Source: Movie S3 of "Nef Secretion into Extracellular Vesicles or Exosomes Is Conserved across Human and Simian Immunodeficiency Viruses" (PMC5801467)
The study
The authors ask whether the Nef proteins of HIV and SIV are associated with extracellular vesicles (EVs, small membrane vesicles released by cells), using transfected cultured cells, infected primary cells and plasma from SIV-infected macaques.

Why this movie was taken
It is part of the physical characterisation of EV preparations from cultured cells. Human HEK-293 cells were transiently transfected with HIV nef fused to GFP; companion movies show preparations from mock- and GFP-transfected cells. EVs were isolated from the culture supernatant by low-speed spins, 0.22 µm filtration and polyethylene glycol precipitation, then diluted in PBS and filmed on a ZetaView nanoparticle tracking instrument. No cells are in view: the single greyscale panel shows particles in suspension as bright spots on a dark background. The instrument counts tracked particles to obtain concentration and uses their Brownian motion to calculate diameter. The paper does not describe the spots as a readout of GFP. Frame interval and scale are not given, and no labels are printed.

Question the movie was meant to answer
How many particles are in the preparation, and how do they move, as a measure of their concentration and size distribution?

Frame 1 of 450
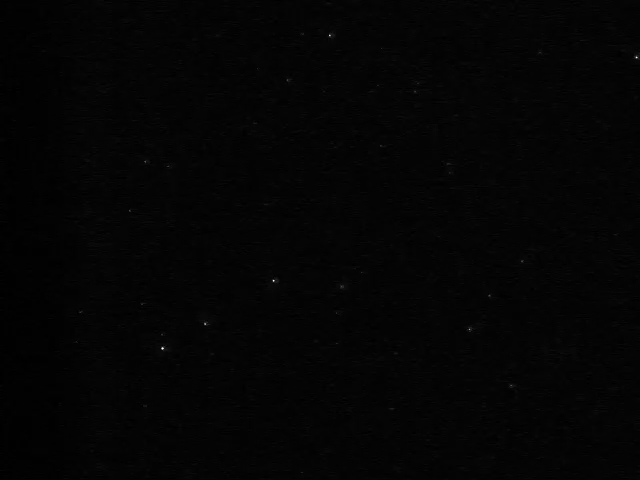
The particles suspended here are material that HEK-293 cells, transfected with Nef-GFP, shed into their medium. Cells generally release EVs either by fusing multivesicular endosomes with the plasma membrane (exosomes) or by budding directly from it. Nef carries an N-terminal myristate that helps it bind the inner face of membranes, so it could plausibly be carried into such vesicles, but this movie cannot show that: the spots are most likely laser light scattered by any particle, with or without Nef-GFP. Filtration should have removed most cell debris and large vesicles, whereas polyethylene glycol can also bring down protein aggregates and lipoproteins, so not every spot need be an EV.

Detached from cells and diluted in PBS, the particles should be passive, jostled by water molecules, with smaller ones diffusing faster; tracking that jitter gives diameter, and counting gives concentration.

At the start the suspension is sparse and well dispersed, with a handful of bright particles and a couple of dozen or so fainter ones, mostly far enough apart to follow individually. The range of brightness suggests a mixed population, since scattering rises steeply with size, but depth relative to the focal plane also matters. A single frame says nothing yet about motion.

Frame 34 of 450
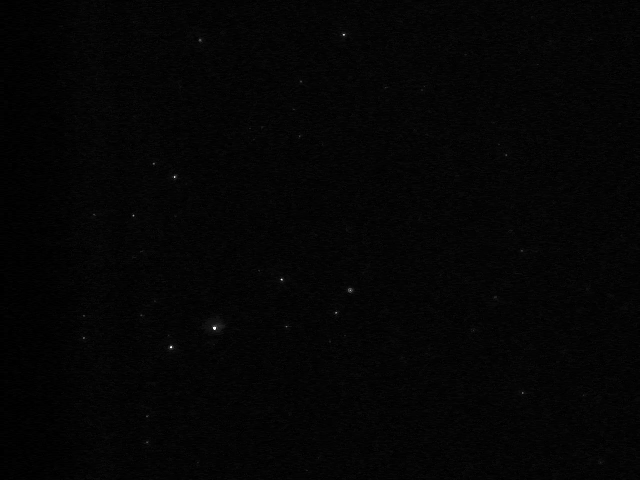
The vesicles and any co-precipitated particles are moving passively: nearly nine in ten of those that can be followed have shifted the same way, toward the right, and a bright one at that edge has left the field. Shared displacement points to slow bulk flow of the PBS, and particles in the upper half travel on average about twice as far as those in the lower half, so the flow is sheared. Residual flow after loading or convection would both fit; laser-driven convection is known from another tracking instrument (PMC8478152). On top of it individuals diverge: some slip downward and others climb, as expected if each diffuses independently. Only this scatter carries size information, so drift must be removed before diameters are calculated, and one average would not suffice.

Brightness is less reliable than I first suggested. One particle below and left of centre flares with a halo about five times while staying on its path, and another near the top blazes for about ten frames, collapses and later flashes once more. Such swings, over a frame or two, probably reflect tumbling of an irregular aggregate, though movement in depth through the light is possible. The suspension stays sparse, with no clear clumping.

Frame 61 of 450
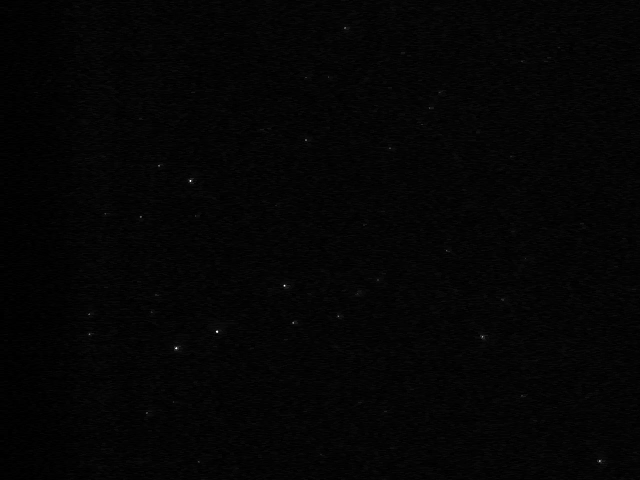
The particles keep drifting passively rightward with the fluid, with Brownian motion on top of that flow. Those in the upper half again travel about twice as far as those in the lower half. A bright upper-left particle goes two to three times as far as many neighbours, while a lower-left one advances modestly; the sheared flow explains part of this contrast and diffusion the rest. Vertical steps go both ways, so settling now looks a less likely cause of the drift than slow convection or residual flow. A single net step cannot size a particle; that needs many successive displacements.

The flaring particle flares about five times, each for only a frame or two, while hardly moving and while nearby particles stay fairly steady. This fast repetition favours a tumbling, irregular particle, perhaps a large aggregate, over drift in depth. By contrast, a ringed particle near the centre ends blurred and faint, and the one that flashed high in the field fades away, while two toward the right sharpen: probably exchange through the focal plane, although a long dim phase is possible for the upper one. The number in view therefore stays roughly steady, without visible clumping.

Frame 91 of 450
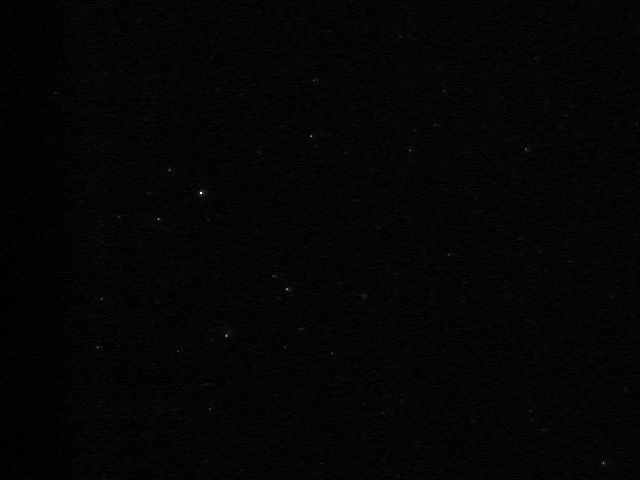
Brownian motion pulls neighbouring particles apart while slow flow carries them together. Two at the left margin drift rightward, one wandering up and the other down, so their gap grows by about half by frame 90. They share nearly the same fluid, so independent diffusion best explains the divergence. The upper half is still carried rightward more than twice as far as the lower half, while vertical steps go both ways.

Just before this frame the suspension probably went unrecorded for a while. In one frame-to-frame step most particles land further right by about as much as 25 ordinary frames of flow would carry them, the left pair's gap grows further, several particles vanish and others appear, including one beside the central particle. A jolt would not cause such turnover, so a recording gap or dropped frames fit better, and this step must be left out of diffusion tracks.

Before it, a bright lower-left particle fades over about ten frames, and others near the top and at right were already dimming, probably by leaving focus. The upper-left particle likewise dims and recovers slowly. The halo-forming particle instead flares seven times, usually for one or two frames, which still singles it out as probably tumbling.

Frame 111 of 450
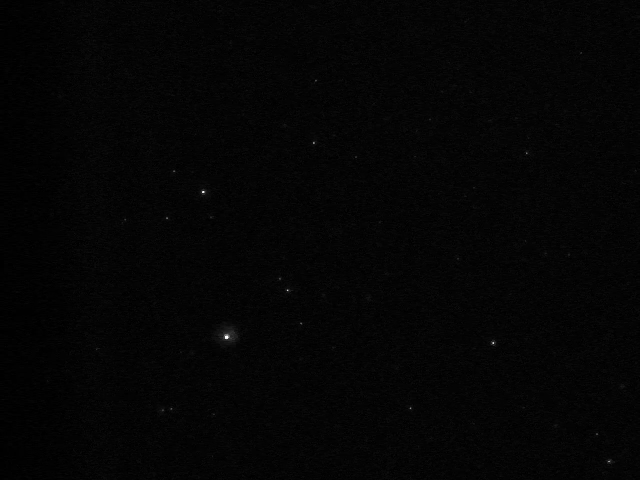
The particles are still carried by weak rightward flow, but Brownian motion now accounts for much of the difference between them. Near the bright upper-left particle, a fainter one advances several times as far as it does; one below the centre climbs while another above it sinks. The brightest particles have mostly moved little, as expected if they are larger and diffuse more slowly, though one short interval cannot establish that.

The halo-forming particle flares about five times, dropping to a faint spot between flares within a frame or two, and ends in its strongest flare yet, almost without moving sideways. Its neighbours change far more slowly, so I would again favour a tumbling, irregular particle, possibly an aggregate, over slow movement through the focal plane; interference between unresolved particles is another possibility.

A particle toward the lower right instead appears and brightens progressively in place, probably rising or sinking into focus. Others fade at the left, so turnover continues. Two faint particles at lower left draw closer but remain separate, showing no aggregation.

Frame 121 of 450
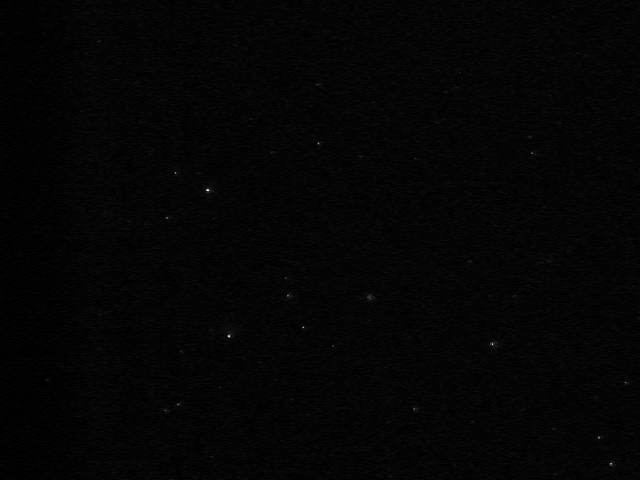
Independent Brownian motion keeps separating neighbouring particles within the weak rightward flow. The two faint lower-left particles that had drawn together now part, one climbing as it moves right and the other advancing less, so their approach was probably a chance encounter rather than binding. Near the centre, another close pair also separates: one moves mainly right, the other mainly down.

The brightest particles no longer behave alike. The upper-left one advances about as far as many fainter ones, while the bright one at right barely moves. That weakens my suggestion that the brightest particles are the slow ones; it would take longer tracks to tell.

The halo-forming particle collapses, recovers to a compact spot, flares again and shrinks back, with almost no sideways motion. Such rapid reversals still fit tumbling of an irregular particle best, without proving it is an aggregate. A blurred particle right of centre also brightens, fades and returns in place; because it stays diffuse, it probably lies outside the focal plane, where its light fluctuates as well.

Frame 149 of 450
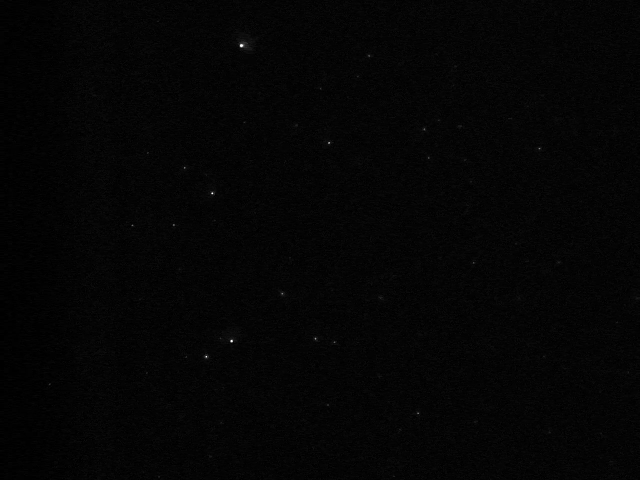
Near the top of the field, a second strongly fluctuating particle shows itself: it flares with a halo, all but vanishes, returns faintly and flares again, having moved only slightly rightward. It lies about where the early flasher near the top would have drifted, so it may be that particle returning from a long dim phase. Meanwhile the original halo-forming particle flares about ten times, each flare usually lasting a frame or two. The two are once bright together, but in the next frame the upper one peaks while the other has collapsed, so a shared change in illumination cannot explain them. Tumbling of irregular particles still fits best.

Weak rightward flow persists, again somewhat faster in the upper half, but the remaining member of the central pair edges left against it, as diffusion allows; its upper partner has faded. Two particles below the centre draw together yet stay separate.

Turnover is heavy: the bright particle at right and two near the lower-right corner fade, while a new one beside the original flarer brightens steadily, probably coming into focus. Counting therefore needs many frames, since flickering particles could be missed or counted twice.

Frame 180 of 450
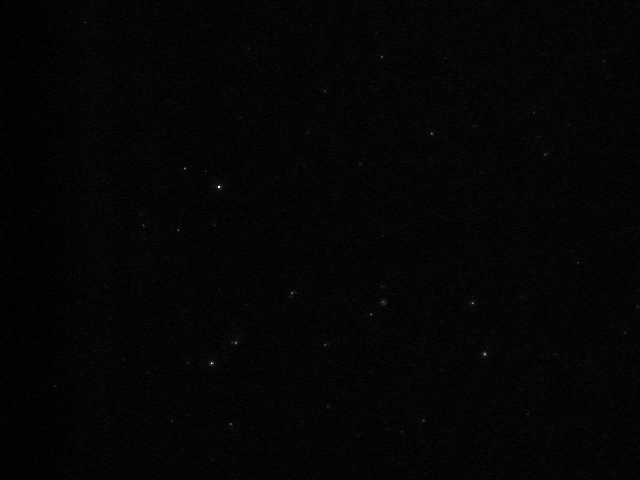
The particles still combine weak rightward flow with independent diffusion: the bright upper-left one advances and climbs, while its fainter neighbour barely advances and several others sink slightly.

The second flarer, near the top, has its most active phase so far: between frames 156 and 168 it flares four times with a broad halo, collapsing almost to nothing between flares while hardly moving, and then goes dark. The halo-forming particle flares twice early on, the second time while the upper one is collapsing, and then stays faint, while its lower-left neighbour stays fairly steady. Their different timing again fits independent tumbling. In this dim phase a weaker lobe lies beside the halo-former. That would suit a composite aggregate or two unresolved particles, though an optical side-lobe is possible.

The two particles below the centre draw a little closer before one fades, still separate, and its partner does not brighten. The apparent merger is therefore better explained by loss from the focal plane than by binding or fusion.

Two particles at right come up from faint, probably entering focus as others are lost. Exchange in depth thus keeps renewing the counted sample.

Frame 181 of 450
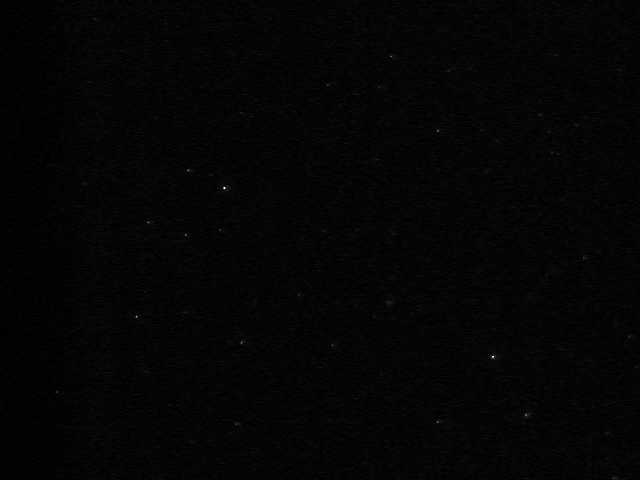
The particles have probably been diffusing and drifting for much longer than one recorded frame. Most of those I can match have moved rightward, with unequal vertical steps: a particle below and left of the bright upper-left one sinks while its left neighbour climbs. Several have faded or appeared too. The halo-forming particle's previously steady lower-left neighbour is gone, a sharp particle at right has vanished, and two bright ones now stand out, at left and lower right. A jolt or sudden flow could shift everything together, but would not readily explain this divergence and turnover, so a recording gap or dropped frames fit better. It comes exactly 90 frames after the similar break at frame 91, which suggests recording in blocks.

The matched particles have therefore probably continued their slow flow and independent diffusion unseen. Treating this as a normal step would exaggerate diffusion and underestimate diameter, or break tracks. The halo-forming particle is still dim, but I cannot tell whether it flared in between, nor how the newcomers entered focus.

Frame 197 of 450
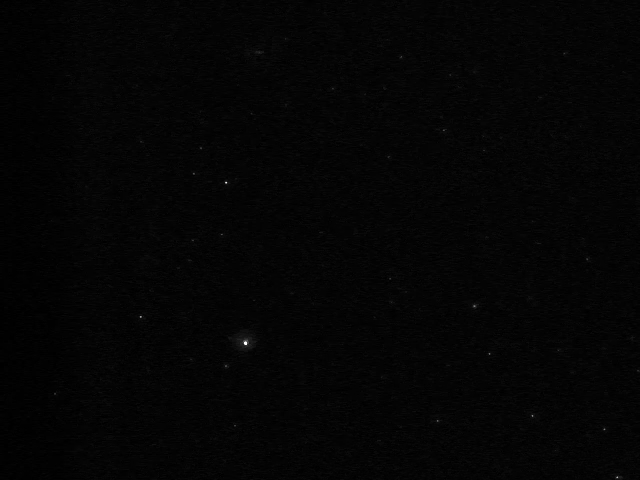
The particles still drift and diffuse passively, and the unevenness of their shared flow is now pronounced. Most followable ones in the upper half go rightward, some by much more than their neighbours, whereas those in the lower half hardly advance on average and several, including a bright one at lower right, edge slightly left. The upper half has led in the earlier intervals too, so a slow convection pattern or velocity gradient is likely, with diffusion adding scatter. Subtracting one average drift would then leave residual flow and slightly bias diameters. Steps are again small and continuous, consistent with frame 181 having followed a recording gap.

The halo-forming particle brightens, weakens, recovers, dips, then flares strongly. A particle near the top, probably the second flarer, rises from a faint spot to a brief double flare around that last dip and collapses as the first one peaks, which again fits independent tumbling.

The bright lower-right particle dims while a new one appears above it and persists, probably exchange in depth.

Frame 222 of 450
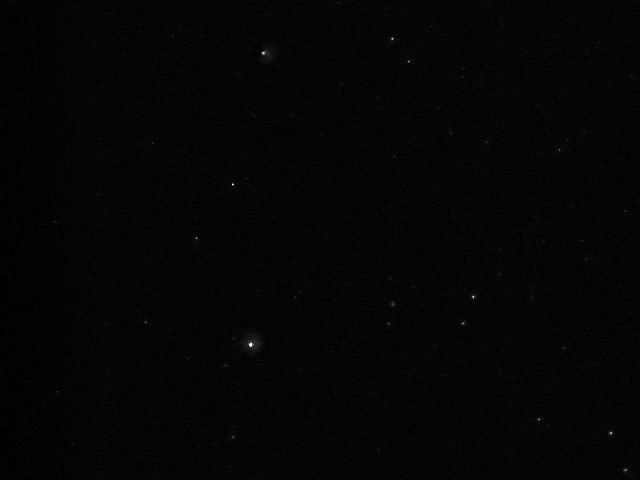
The particles in the lower half are now carried rightward again: the halo-forming particle and three toward the lower-right corner all advance about as far as the bright upper-left one. The lower half still lags the upper on average, but by much less, so the gradient persists and the near-standstill at frame 197 was probably exaggerated by diffusion over a short interval. Independent Brownian motion still breaks up the shared drift. One particle right of centre climbs and edges left, while near the top one holds its place as its neighbour moves right and sinks.

The halo-forming particle flares about six times, returning to a faint spot between flares. The second flarer stays faint through most of these, flashes once while the first is fairly bright, and flares again at the end, when both are bright. With the bright upper-left particle no brighter, this looks like chance overlap of independent fluctuations, still compatible with tumbling, rather than a change in illumination.

A new particle beneath the climbing one brightens without sign of joining it, probably entering focus, while others fade. The preparation remains sparse, with no visible clumping.

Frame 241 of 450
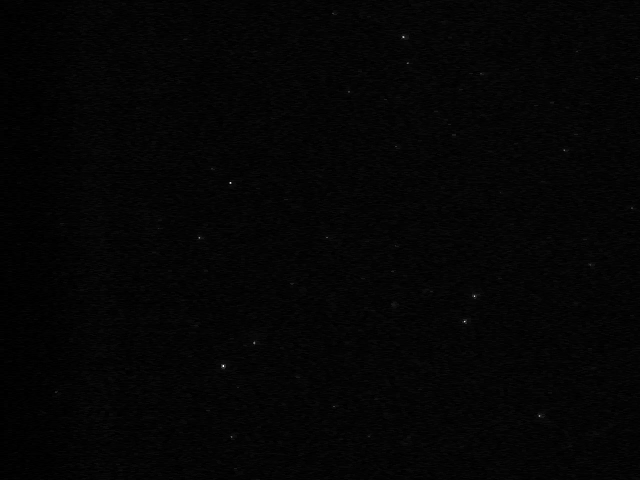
The shared flow carries particles on at about the same average speed as before, but unevenly: those in the upper half advance on average nearly three times as far as those in the lower half. Brownian motion makes single paths depart from this. Several particles at left scarcely advance and the bright upper-left one slips back slightly, and several followable ones rise a little, which again speaks against settling. Near the top, one of two neighbours moves well to the right while the other stays almost in place; they come closer without joining, probably by chance diffusion.

The halo-forming particle collapses unevenly, with two brief recoveries, and is otherwise faint. The second flarer nearly vanishes, flares twice more within a few frames around 226 to 230, then disappears. Their different timing again fits independent tumbling, though such long dim phases could also mean they are leaving focus.

The faint particle below and left of the halo-former brightens steadily to become the brightest in view, probably by entering focus. Two near the lower-right corner are lost: one fades, the other may have crossed the edge.

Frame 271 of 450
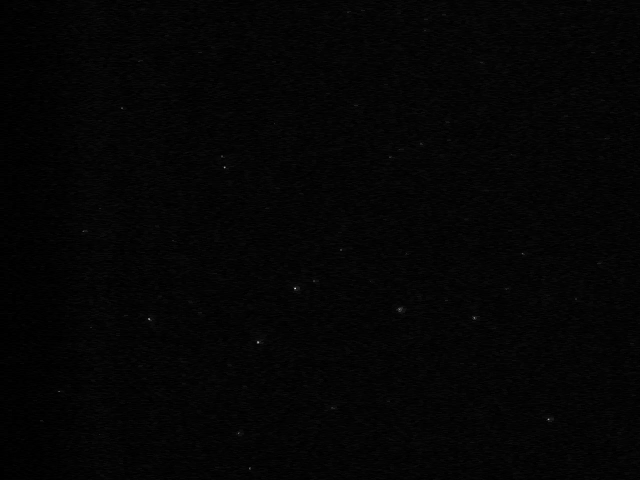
Independent diffusion moves neighbouring particles past each other without visible binding. Near the centre, a second particle brightens beside a faint one; the faint one stays close, passes across its upper side and ends almost touching it on the right. After the abrupt break just before this frame, a faint particle stands clearly apart to the right; if it is the same one, their proximity was only an encounter.

Until that break the upper half is still carried rightward faster than the lower half, and the lower-left particle that had become the brightest stays bright. It is then suddenly missing, as are several fainter ones, while newcomers appear at left and two faint upper-left ones sharpen. Others shift only modestly, mostly rightward. This is the third such break at exactly 90-frame spacing, so the movie was very probably recorded in blocks, with particles exchanging in depth unseen.

The halo-forming particle flares about four times, so its faintness at frame 241 was a dim phase rather than loss of focus; it sits in the same place on both sides of the break. The bright upper-left particle fades; whether one of the sharpened pair is its return is uncertain.

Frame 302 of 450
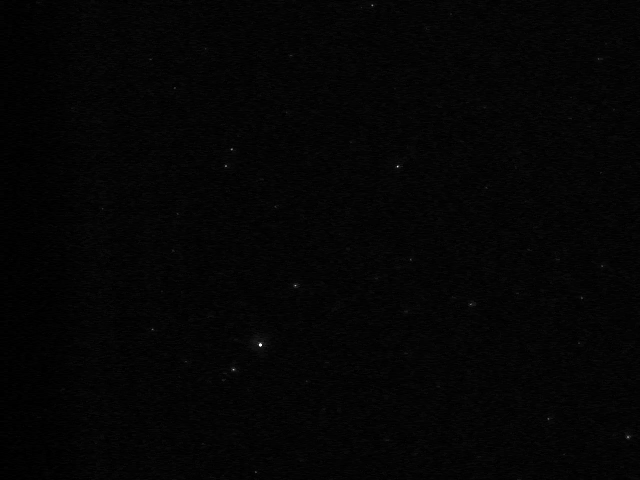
The particles are carried rightward as strongly as before, those in the upper half more than twice as far as those in the lower half, and Brownian motion scatters individuals around this flow: some sink, the lower-right one stays nearly in place, and one right of centre climbs and slips slightly left. These small, continuous steps show no sign of another recording gap. The upper-left pair stands farther apart, but the upper member was nearly lost midway.

The compact particle below and left of centre flares about seven times with a broad halo, barely moving. It began where the original halo-former stood in the last frame before the break and behaves the same way, so it is very probably that particle. The diffuse one right of centre, the ringed particle noted early on, brightens unusually strongly for several frames and fades. Their flares overlap briefly but otherwise differ, and the central particle dims slightly during the final flare, so tumbling irregular particles still fit better than changing illumination.

Another particle, above and right of centre, sharpens while sinking, probably entering focus. Several newcomers replace faded particles, without visible clumping.

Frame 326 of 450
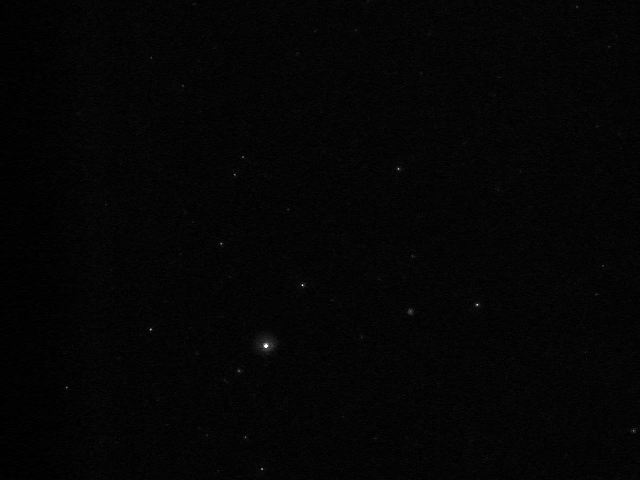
Rightward flow continues to carry most of the particles, nine in ten of those followed, with little difference now between upper and lower halves. Brownian motion still separates individuals: the left-hand one stays almost in place, the lower-right one climbs, and the upper-left pair moves right and down by similar amounts. That shared path could suggest attachment, but their separation changes slightly and their brightness differs, so nearby independent particles in the same flow remain a sufficient explanation.

The haloed particle below and left of centre flares about six times, collapsing between flares, and ends more strongly than it began. The central particle, one above and right of it, and one farther right dim over some ten frames and recover, but the other particles together do not dim, so a common change in illumination is unlikely; slow movement through the focal plane would fit. The flarer's lower-left neighbour brightens and fades on its own schedule, and an upper-left particle flashes. The right-hand particle then stays sharp, probably in focus, while the blurred one right of centre fluctuates repeatedly.

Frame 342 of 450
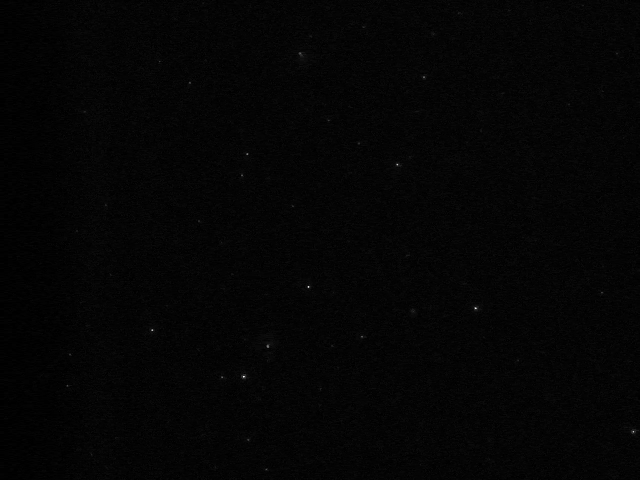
Flow is still carrying many particles rightward, though more slowly and unevenly: those in the upper half advance about twice as far as those in the lower half, while a bright one above and right of centre climbs and slips slightly left, and two farther right barely move. The velocity gradient seen before explains the average and independent diffusion the exceptions. The upper-left pair now diverges, the lower member going about twice as far right while the upper one climbs, which further weakens the idea that they are attached.

The haloed particle flares about five times and ends dim. Near the top, a faint particle flares for three frames with its own halo and collapses; it lies about where the earlier second flarer would have drifted, so it is probably that one again. The two overlap and both end dim while the central particle stays fairly steady, so tumbling still fits better than changing illumination.

The haloed particle's lower-left neighbour brightens progressively and stays sharp, probably entering focus, as a particle left of centre fades. The two remain separate, with no visible clumping.

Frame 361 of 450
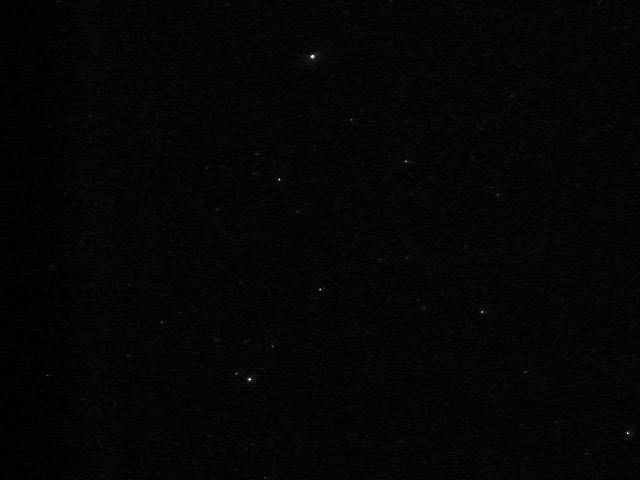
The particles probably went on diffusing through another unrecorded gap just before this frame. Until then the suspension changed gradually, with flow slower than usual and no clear lead of the upper half: the central particle drifted right, the lower-right one edged left, and the upper-left pair faded. Then a steady particle at upper right is suddenly gone, one left of centre is much fainter, and a bright one stands beside the upper-left pair, where a faint particle had been. Survivors are displaced only modestly, mostly rightward. This is the fourth break, again 90 frames after the last, as recording in blocks would give.

The faint particle near the top had almost vanished, and now blazes with a halo close by, probably the same one flaring again. Before the gap, the blurred particle right of centre brightened while its sharp neighbour dimmed, then faded as that neighbour recovered, again favouring independent tumbling or depth changes over changing illumination. The haloed particle below centre flared three times before the gap and is dim on both sides of it.

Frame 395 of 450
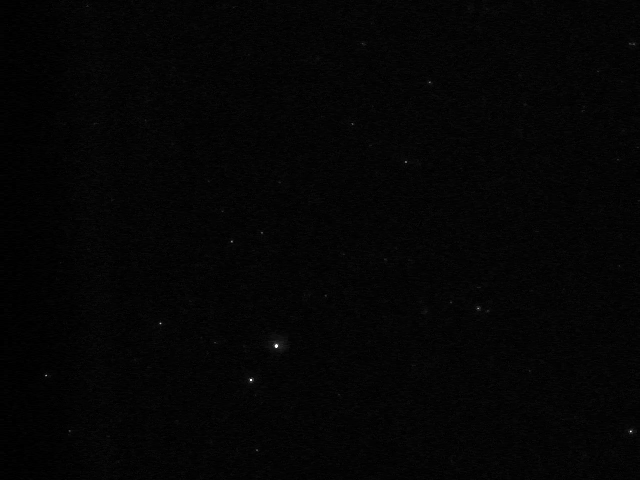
Shared flow is weak but has not stopped: about four in five followable particles still end further right, at roughly two-thirds of the usual speed, so Brownian motion is plainer in single paths. The central particle moves right and down, the sharp one to its right edges left, and one above and right of centre hardly moves. Steps are continuous, with no sign of another gap, as expected within a recorded block.

The particle near the top flares repeatedly for about ten frames, goes dark, flashes again twice in nearly the same place and is lost. The haloed particle below centre is mostly faint during that first bout, but then flares three times, from about frame 385, ending with a broad halo, while its lower-left neighbour stays comparatively steady. Its long faintness was therefore another dim phase, still best explained by tumbling of an irregular particle.

Depth exchange probably explains slower changes: two particles left of centre sharpen as one above them fades, and another emerges at upper right. A faint spot appears beside the dimmed sharp particle on the right; whether it is a passing particle or an optical lobe is unclear.

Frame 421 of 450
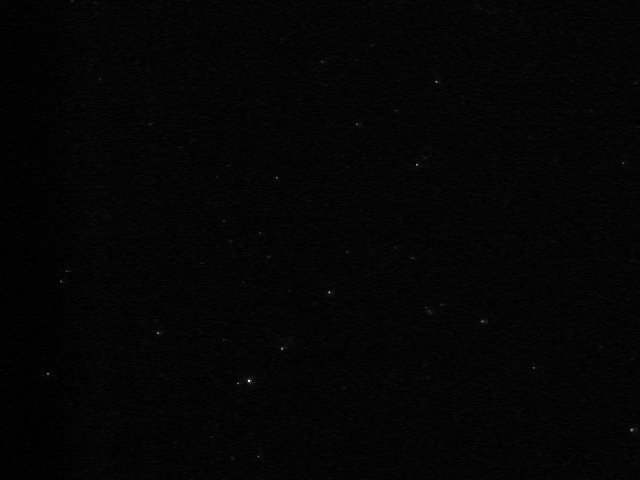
Brownian motion still sets most individual paths, while rightward flow has regained its usual strength. Particles in the upper half advance on average about three times as far as those in the lower half, the same gradient as in most earlier intervals; several in the lower left barely move or edge back, and the lower-right one hardly moves. Several particles sink noticeably while others climb, so settling remains a poor explanation.

The haloed particle collapses, flares three more times within about ten frames, then dims to a persistent faint spot as its lower-left neighbour stays fairly steady. This again fits tumbling. A faint particle appears beside that neighbour and stays close, passing from slightly above its level to slightly below; continued proximity could reflect attachment, but a passing neighbour in the same fluid suffices.

The spot beside the sharp right-hand particle is lost as that particle brightens, making an optical lobe somewhat likelier than a passing particle. The central particle and others sharpen as some at left fade, probably through depth exchange.

